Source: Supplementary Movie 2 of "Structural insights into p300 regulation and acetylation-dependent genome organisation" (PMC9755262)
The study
The authors ask how BRD4-NUT, an oncogenic fusion of the acetyl-lysine reader BRD4 with NUT, works with the acetylase p300 on chromatin. They combine structural and biochemical work with imaging of tagged proteins in transfected cells. BRD4-NUT was already known to form nuclear foci visible by light microscopy.

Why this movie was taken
It is part of the description of the dynamics of wild-type BRD4-NUT and p300, and the text cites it without mentioning any drug or bleaching. Three panels show the same field: left, GFP-BRD4-NUT (greyscale); middle, RFP-p300 (greyscale); right, merge with GFP-BRD4-NUT green and RFP-p300 red, so overlap looks yellow. Live imaging is described on a confocal microscope with a 63x oil objective. The paper's other transfection experiments use Cos7 cells; the line is not stated for this movie. The printed clock runs from 0 to 490 s over 400 frames, about 1.2 s apart. No scale bar is visible in the frames supplied.

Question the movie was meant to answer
How do the BRD4-NUT and p300 nuclear foci behave over several minutes in a living cell?

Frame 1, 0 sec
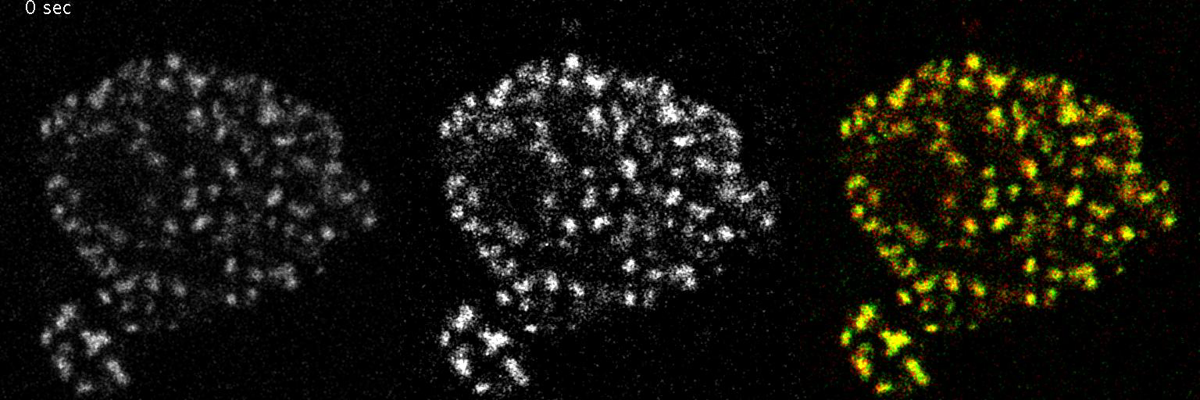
The nucleus already holds a mature set of BRD4-NUT/p300 condensates: dozens of separate foci carry both proteins, with little signal between them. From other work, BRD4's bromodomains dock the fusion onto acetylated histones, while its NUT part binds p300 and stimulates its acetylase activity. p300 then acetylates nearby chromatin, creating more docking sites, so reader and writer reinforce each other and gather chromatin into hyperacetylated compartments. The movie asks how such compartments behave when left alone: whether they stay put, wander, fuse, or exchange partners.

GFP-BRD4-NUT and RFP-p300 mark nearly the same foci, so most overlap in the merge, as expected if the fusion recruits the acetylase. The balance varies, with some foci relatively richer in p300, though noise and the separate display scaling of each channel limit that reading. Irregular and elongated foci suggest chromatin-tethered clusters or neighbours too close to resolve, rather than simple round droplets. Foci crowd the nuclear edge and skirt poorly labelled regions inside, probably nucleoli, although no marker confirms this. A small, separate body beside the main nucleus carries brighter, densely packed foci; it could be a micronucleus, a nuclear lobe or part of a neighbouring nucleus. One frame cannot reveal mobility or turnover.

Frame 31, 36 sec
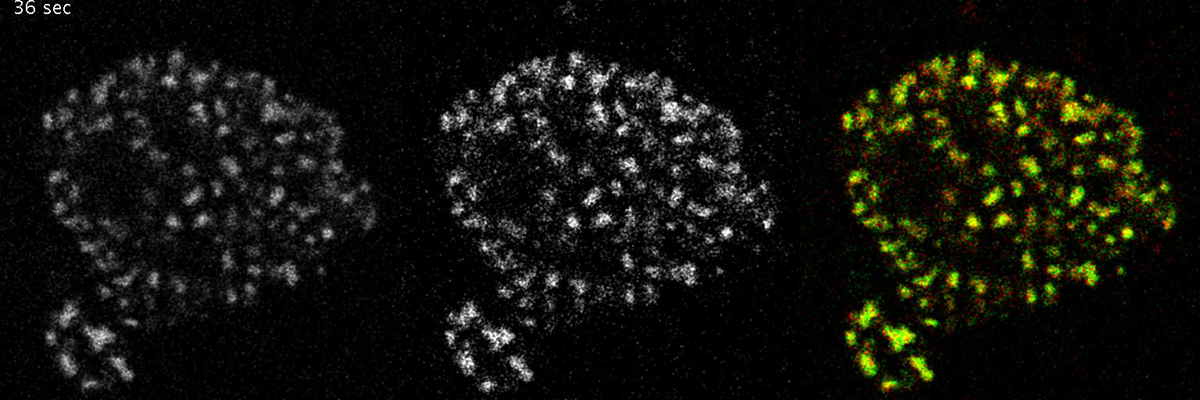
Over this first half minute the condensates keep their places: nearly every BRD4-NUT/p300 focus can be followed, and neighbours hold their relative positions while each jiggles by less than about its own width. This restrained motion fits compartments tethered to chromatin, probably through BRD4 bromodomains on acetylated histones, so that each focus moves only as far as its chromatin fibre allows. Freely diffusing droplets of this size would be expected to wander and meet more often. Closely spaced pairs in the nuclear interior stay separate, and no lasting fusion or splitting is clear. Some foci change outline or seem to turn slightly, which could be local chromatin movement or small shifts through the optical section.

The p300 signal weakens relative to BRD4-NUT across the nucleus and the small adjacent body alike, without an obvious rise between foci, so RFP bleaching is likelier than p300 release. Stable positions do not mean fixed contents: molecules may still exchange rapidly, which this imaging cannot show.

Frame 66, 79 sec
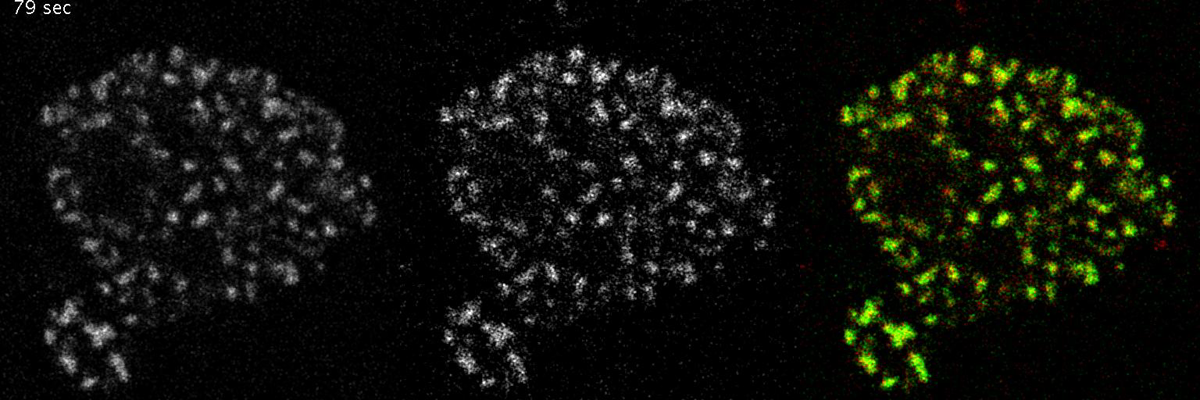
The condensates move mostly as one body: the whole nucleus and the small adjacent body drift together, by about three quarters of a focus width since the start, so much of each focus's apparent travel is shared. This could be cell or stage movement. With it removed, a typical BRD4-NUT/p300 focus lies only about a fifth of its width from where it began, scarcely more than at 36 s, and close neighbours in the nuclear interior keep their spacing. This points to restrained motion more than to slow free diffusion, and strengthens the idea that chromatin tethers the foci. The small adjacent body also keeps its arrangement of foci.

The population shows no clear coarsening either: small foci persist beside larger ones, and neighbours come close without a lasting merger. In simple liquids, droplets can grow by fusion or at the expense of smaller ones; here the surrounding chromatin probably keeps the foci apart, though slower growth could be missed. Brief bridges and outline changes come and go with noise or focus.

p300 signal dims further while BRD4-NUT holds up better, still without a visible rise between foci, so bleaching remains the likelier cause.

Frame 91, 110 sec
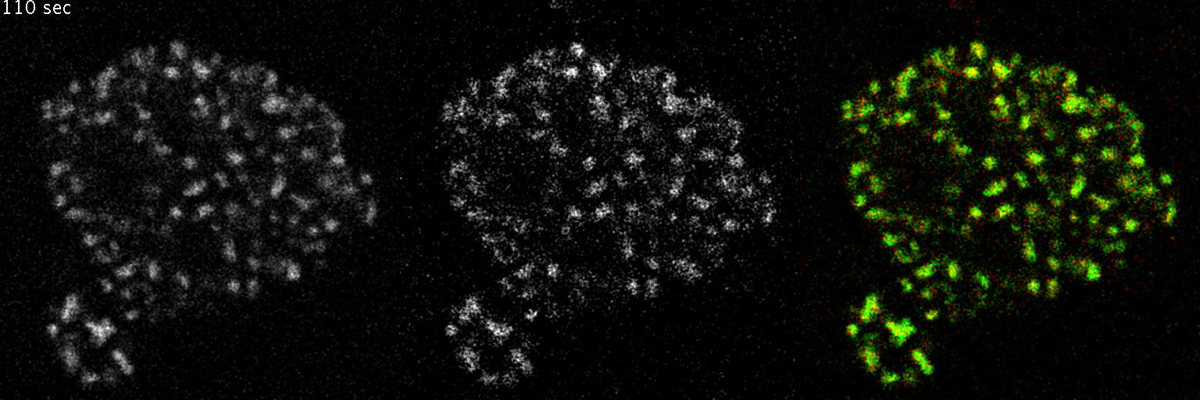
The condensate network holds its arrangement for another half minute, and the new information is in the shapes of the foci. Several elongated BRD4-NUT/p300 foci in the nuclear interior keep their long axes and much the same orientation from 79 to 110 s, and a small ring-like cluster nearby keeps its dim centre. A freely relaxing liquid droplet this small would usually be expected to round up within seconds. Persistent non-round shapes therefore suggest that the underlying chromatin sets the form, with the proteins bound along an acetylated stretch, or that each shape is several unresolved foci held side by side. A very viscous or gel-like condensate could look the same.

Close neighbours still show no lasting merger, and the small adjacent body keeps its pattern. Fainter foci flicker in contrast but recur at the same sites, so I do not read them as assembling or dissolving. p300 signal remains concentrated in the BRD4-NUT foci despite its weaker, noisier signal, giving no sign that the acetylase is leaving.

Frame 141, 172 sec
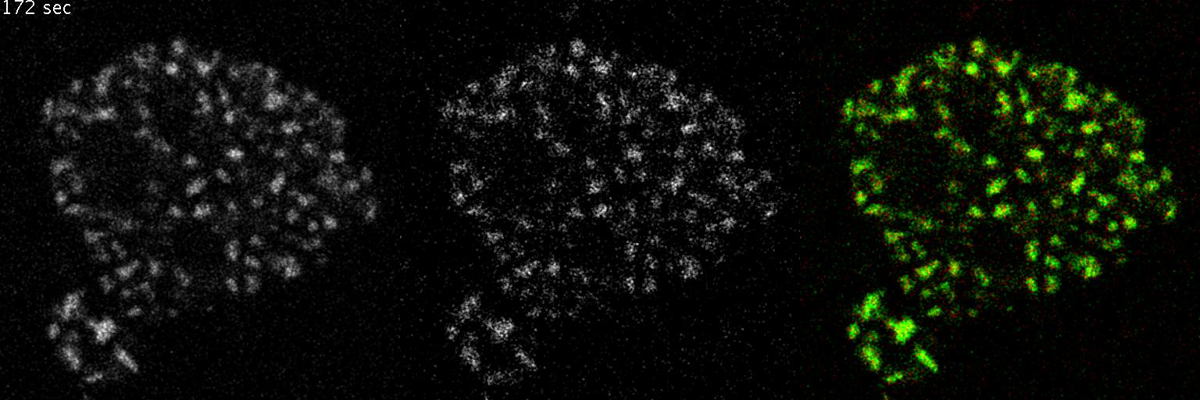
Most of the condensate network still holds its arrangement over this minute, but two local changes outlast the flicker. The small ring-like cluster loosens by about 131 s into separate BRD4-NUT foci that remain apart at 172 s. This favours my earlier alternative that it was several unresolved foci rather than one hollow compartment, so its ring shape should not count as evidence for a stable non-round condensate. Local chromatin motion or a tilt through the optical section probably separated the pieces; true fission is possible but not shown.

Beside an elongated focus in the nuclear interior, another focus becomes distinct from about 120–131 s and persists. It may have moved into the optical section, although local assembly cannot be excluded.

Larger elongated foci nearby keep their form, while at least one small one swivels in place, consistent with flexible tethering. p300 dims further but still marks many BRD4-NUT foci.

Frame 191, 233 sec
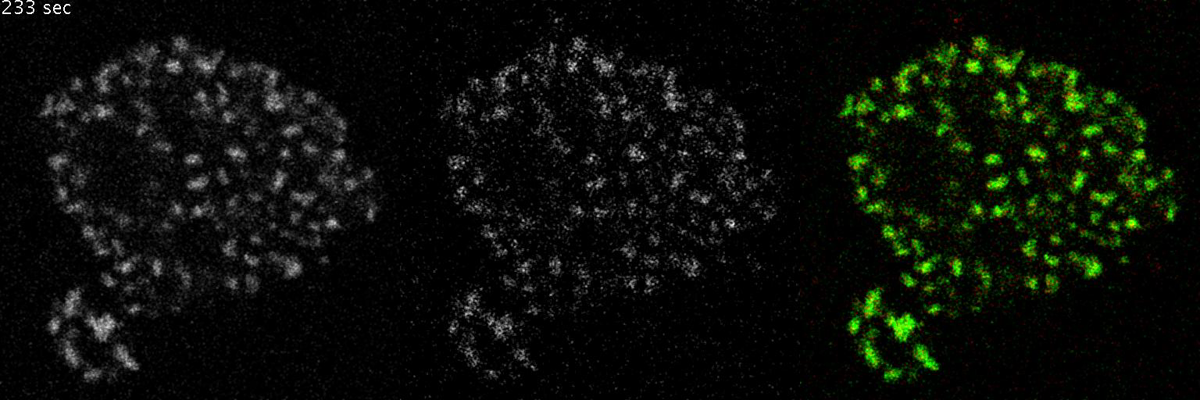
Nearly four minutes in, the condensates still occupy the same neighbourhoods. The nucleus as a whole has now drifted nearly two focus widths, but relative to that shared motion a typical BRD4-NUT focus lies only about a third of its width from its starting place, so displacements build up slowly. Foci in the nuclear interior, including a side-by-side pair, have still not merged.

One elongated focus in the upper interior is already a brighter upper and weaker lower part at 172 s, and the dip between them deepens slightly through 233 s without the parts separating. At least some elongated foci are therefore probably neighbouring clusters held side by side on flexible chromatin, which tempers my earlier use of stable elongated shapes as evidence against liquid behaviour. Tilt through the optical section could also deepen the dip, and true fission is not shown. Other interior foci change orientation in place, and a rod in the small adjacent body keeps its length while dimming a little.

p300 has faded to about a third of its starting signal, so the foci look dominated by BRD4-NUT. What remains still follows them, with no rise between foci, so bleaching remains likelier than release.

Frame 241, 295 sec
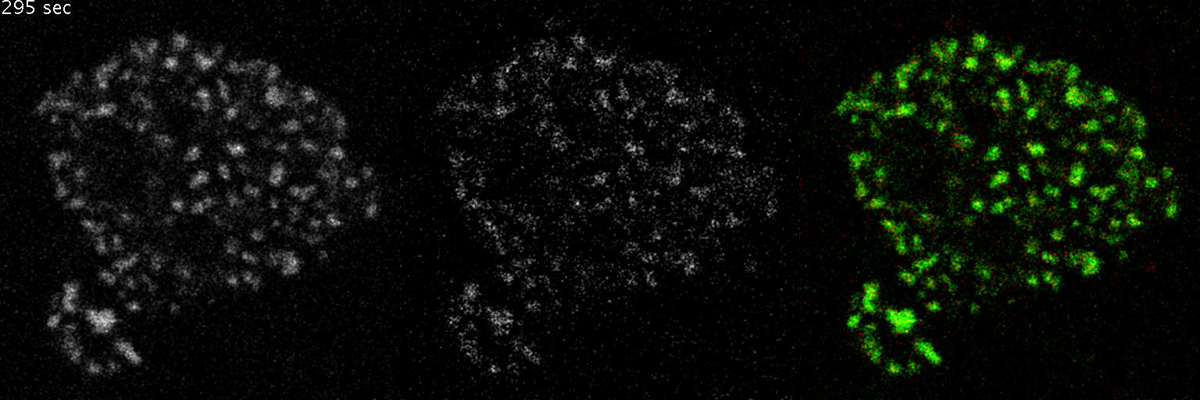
The condensates remain confined at nearly five minutes: most BRD4-NUT foci keep their neighbours, and the side-by-side pair in the nuclear interior has still not merged. Where the main nucleus meets the small adjacent body, an elongated focus keeps its length throughout rather than rounding up. Persistence of this shape fits chromatin holding it, or several clusters lying side by side.

A focus beside it loses about a third of its brightness, gradually from about 260 s, and one rod in the small body dims over the same period while the body's largest focus stays strong. Neither fading focus vanishes. Such nearby, partial losses more likely reflect slight nuclear tilt or movement out of the optical section than dissolution, although one section cannot separate them.

p300 signal is too sparse in a single frame to judge focus by focus. Taken over about ten seconds, however, it still follows the BRD4-NUT pattern across the nucleus as closely as at the start, so the acetylase shows no sign of leaving the foci.

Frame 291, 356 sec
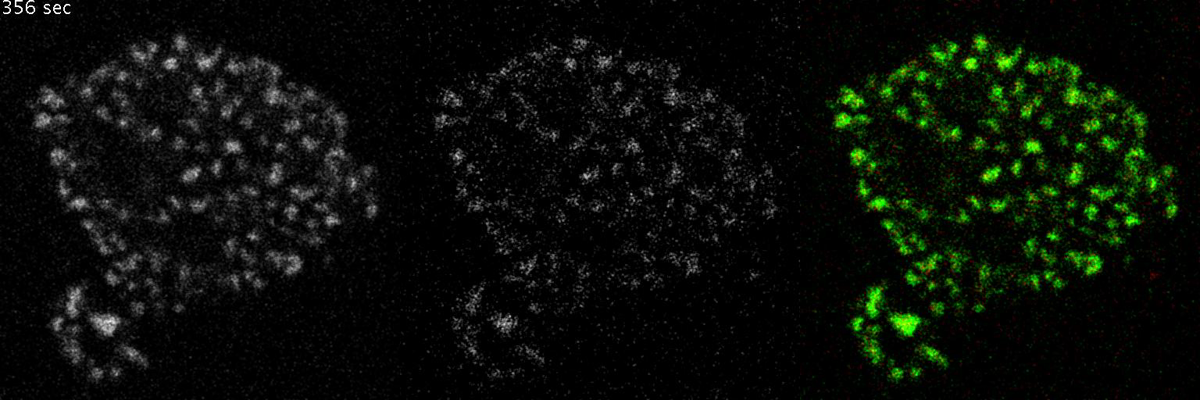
The chromatin carrying the condensates lurches at one nuclear pole, beside the large poorly labelled region. BRD4-NUT foci there sit still until about 330 s. Then an elongated focus slides, largely intact, about four focus widths toward the nuclear edge within ten seconds. It creeps on to nearly six widths by 356 s, where it is one of two foci against the edge that remain separate. Displacement on this scale ends the earlier rule that foci stay within about a focus width.

The move is regional. Foci along the adjoining border of the poorly labelled region shift the same way by up to about a focus width, an elongated focus above bends into distinct parts, and foci along the opposite border barely move. The nuclear edge at this pole also bulges outward by about a focus width by 350 s. A shared shift that weakens with distance and comes with a bulge suggests a sudden local deformation of chromatin and envelope dragging tethered foci, rather than independent diffusion. The force behind it is not visible, and nuclear tilt could contribute.

p300 travels with the BRD4-NUT foci throughout, so the complex moves as a unit. Elsewhere, the interior side-by-side pair stays unmerged.

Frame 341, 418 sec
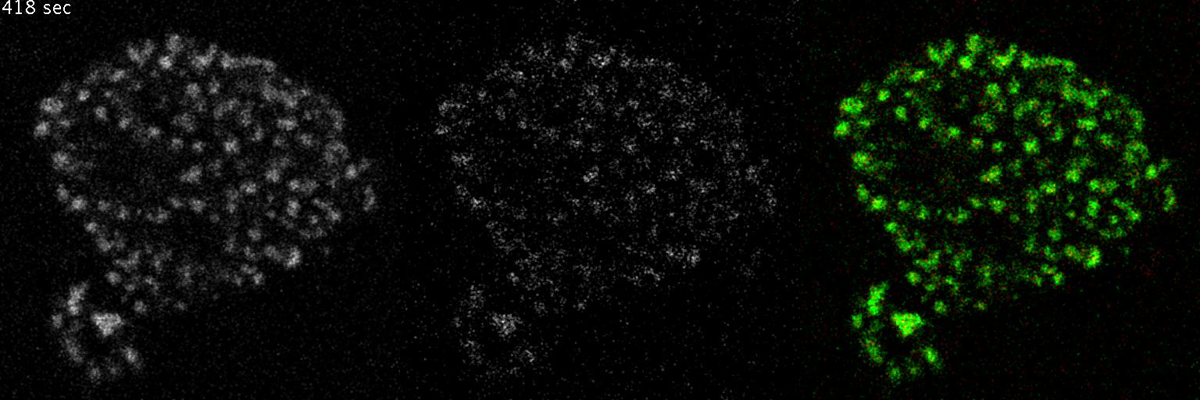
The nuclear pole that lurched begins to relax while its condensates keep their new arrangement. Its bulged edge retreats about halfway by 418 s; the two BRD4-NUT foci stay against it, separate, and slide along it by about a focus width. The poorly labelled region beside them shrinks by roughly a tenth. This looks like a lasting local rearrangement of chromatin within a partly elastic envelope, although a small change in optical section could alter both outlines. The interior side-by-side pair also remains unmerged.

Near the opposite nuclear edge, a strong focus dims and spreads into a broader patch from about 366–377 s, and a neighbour brightens until it is a distinct focus of similar strength by 418 s. Flexible chromatin probably spreads linked clusters apart, although tilt could also reveal a neighbour, and fission is not shown. An elongated band along the envelope nearby keeps its length, consistent with tethering.

Resolved foci become slightly more numerous, the reverse of coarsening. In the small body, a rod shortens from about 30% longer than its neighbours' spacing to a compact outline, possibly by turning end-on. p300 still follows the BRD4-NUT foci across the nucleus, though single frames show it only sparsely.

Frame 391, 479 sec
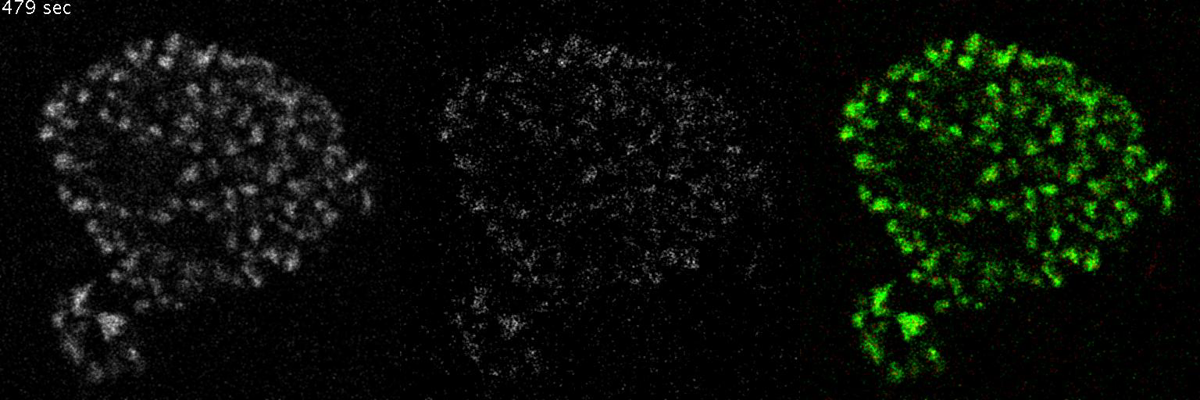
The nuclear pole finishes relaxing: its edge returns to about where it lay before the lurch, yet the two BRD4-NUT foci carried there stay against it, still separate. The outward bulge was therefore temporary, while the rearrangement of foci within the nucleus has lasted more than two minutes. Local chromatin probably settled into a new configuration instead of springing back with the envelope. The poorly labelled region continues to narrow slightly, which could be real or a change in optical section.

Elsewhere the network keeps its layout. The chain of foci bordering the large poorly labelled region stays ordered, so confinement still prevails over free wandering or coarsening. A faint tail extending from one edge focus toward that region is present throughout the minute while the main focus stays in place; it may be a strand of labelled chromatin or a neighbouring cluster. At the chain's inner end, a weak focus brightens gradually by about a third, for which axial movement and assembly cannot be separated.

p300 is sparse in any one frame, but over about ten seconds it still marks nearly every BRD4-NUT focus. The evidence favours compartments held by flexible chromatin; it does not reveal their internal fluidity or molecular turnover.

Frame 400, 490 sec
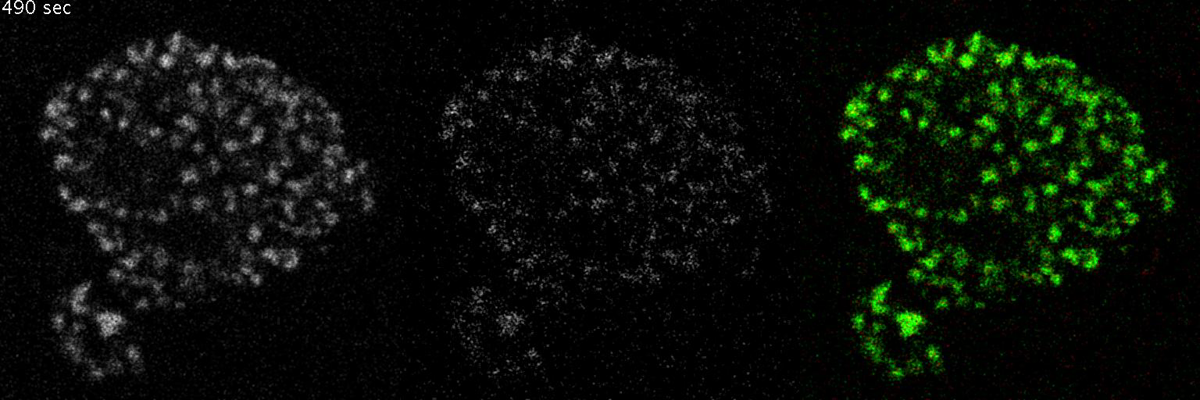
The condensates end the movie still confined: over these last 11 seconds, BRD4-NUT foci keep their neighbours and the curved band along the nuclear envelope holds its shape. Near the nuclear edge, signal bridging closely packed foci strengthens and weakens from moment to moment, but no pair merges for good, and the two foci at the pole that shifted remain clearly apart. Proximity alone therefore does not lead to rapid coalescence here, probably because each focus is anchored to its own stretch of chromatin, though slow fusion could outlast the recording.

p300 has fallen to about a fifth of its starting signal, yet averaged over several seconds it still marks nearly all BRD4-NUT foci, with no relative rise between them. Some residual bleed-through from GFP cannot be excluded, but the fading looks like bleaching rather than loss of the acetylase.

Across eight minutes, the foci jiggle, reshape and once lurch regionally without coarsening. This supports long-lived compartments on flexible chromatin. Lasting foci can still exchange molecules: in LO2 cells, BRD4-NUT puncta recovered from bleaching with a time constant of about 44 s (PMC9870903). This movie does not test that.

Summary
From other work, BRD4 bromodomains bind acetylated histones while NUT recruits and stimulates p300, whose acetylation creates more docking sites. This reader-writer loop can gather chromatin into hyperacetylated compartments. At 0 s, dozens of foci already carry both proteins, in the nucleus and in a small adjacent body. The whole nucleus then drifts by about two focus widths. Relative to that shared motion, a typical focus is displaced by only about a fifth of its width at 110 s and about half at 490 s, as expected if flexible chromatin tethers it. By 131 s a ring-like cluster loosens into separate foci, and one elongated focus resolves into two lobes, so some "single" foci were probably unresolved neighbours. At about 331–340 s foci at one pole lurch together, one of them by four focus widths in ten seconds, as the nuclear edge there starts to bulge. The edge relaxes by 479 s but the new arrangement of foci lasts. A focus near the opposite edge spreads between 366 and 418 s. RFP-p300 fades to about a fifth without a rise between foci, and still follows BRD4-NUT to the end. It fades similarly in the companion movie, so bleaching is likelier than release.

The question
The movie answers this partly. Over eight minutes the foci persist, move locally, change shape and once shift regionally. They do not coarsen: focus number holds and then rises slightly after 350 s, with typical size unchanged. The frames at 0, 110 and 233 s show the lasting layout and co-localisation; 330–356 s shows the regional shift; 418 and 490 s show that many separate foci remain. Close neighbours bridge from moment to moment without a lasting merger. Tethering to chromatin is my inference, and a viscous or gel-like state is also possible. The companion movie of BD1-BD2-AD with p300 shows rounder, more compact foci, so irregular shape here is not simply an imaging limit, though a different cell and expression level could contribute. A single optical section cannot establish fission, fusion or dissolution securely, and molecular exchange is not measured.

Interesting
First, foci at one pole stay put until 330 s, then move together within about ten seconds, with p300 travelling alongside BRD4-NUT and the shift weakening with distance. Chromatin or the envelope may carry them as a linked domain after a sudden release or pull. I am confident in the movement, less in the cause. Three-dimensional tracking with chromatin and lamin labels, with and without actin or microtubule disruption, would test it.

Second, the small body's largest focus changes from branched at 0 s to more compact by 295 s while its area and BRD4-NUT signal stay nearly constant. Slow consolidation of a viscous compartment could explain this, but so could tilt. Its p300 relative to BRD4-NUT is no higher than elsewhere; it simply remains visible longer because it is bright. Confidence is low. Fast z-stacks, plus a lamin label to identify the body, would help.

Third, foci line the large poorly labelled region, which narrows by about a quarter after the lurch. If it is a nucleolus, foci may sit on perinucleolar chromatin or simply be excluded from its interior, and the rearranged chromatin may encroach on it; a shifted optical section could also narrow it. I am confident in the arrangement but not the identity. Fibrillarin and acetyl-histone labelling in three dimensions, compared with randomised focus positions, would test these.

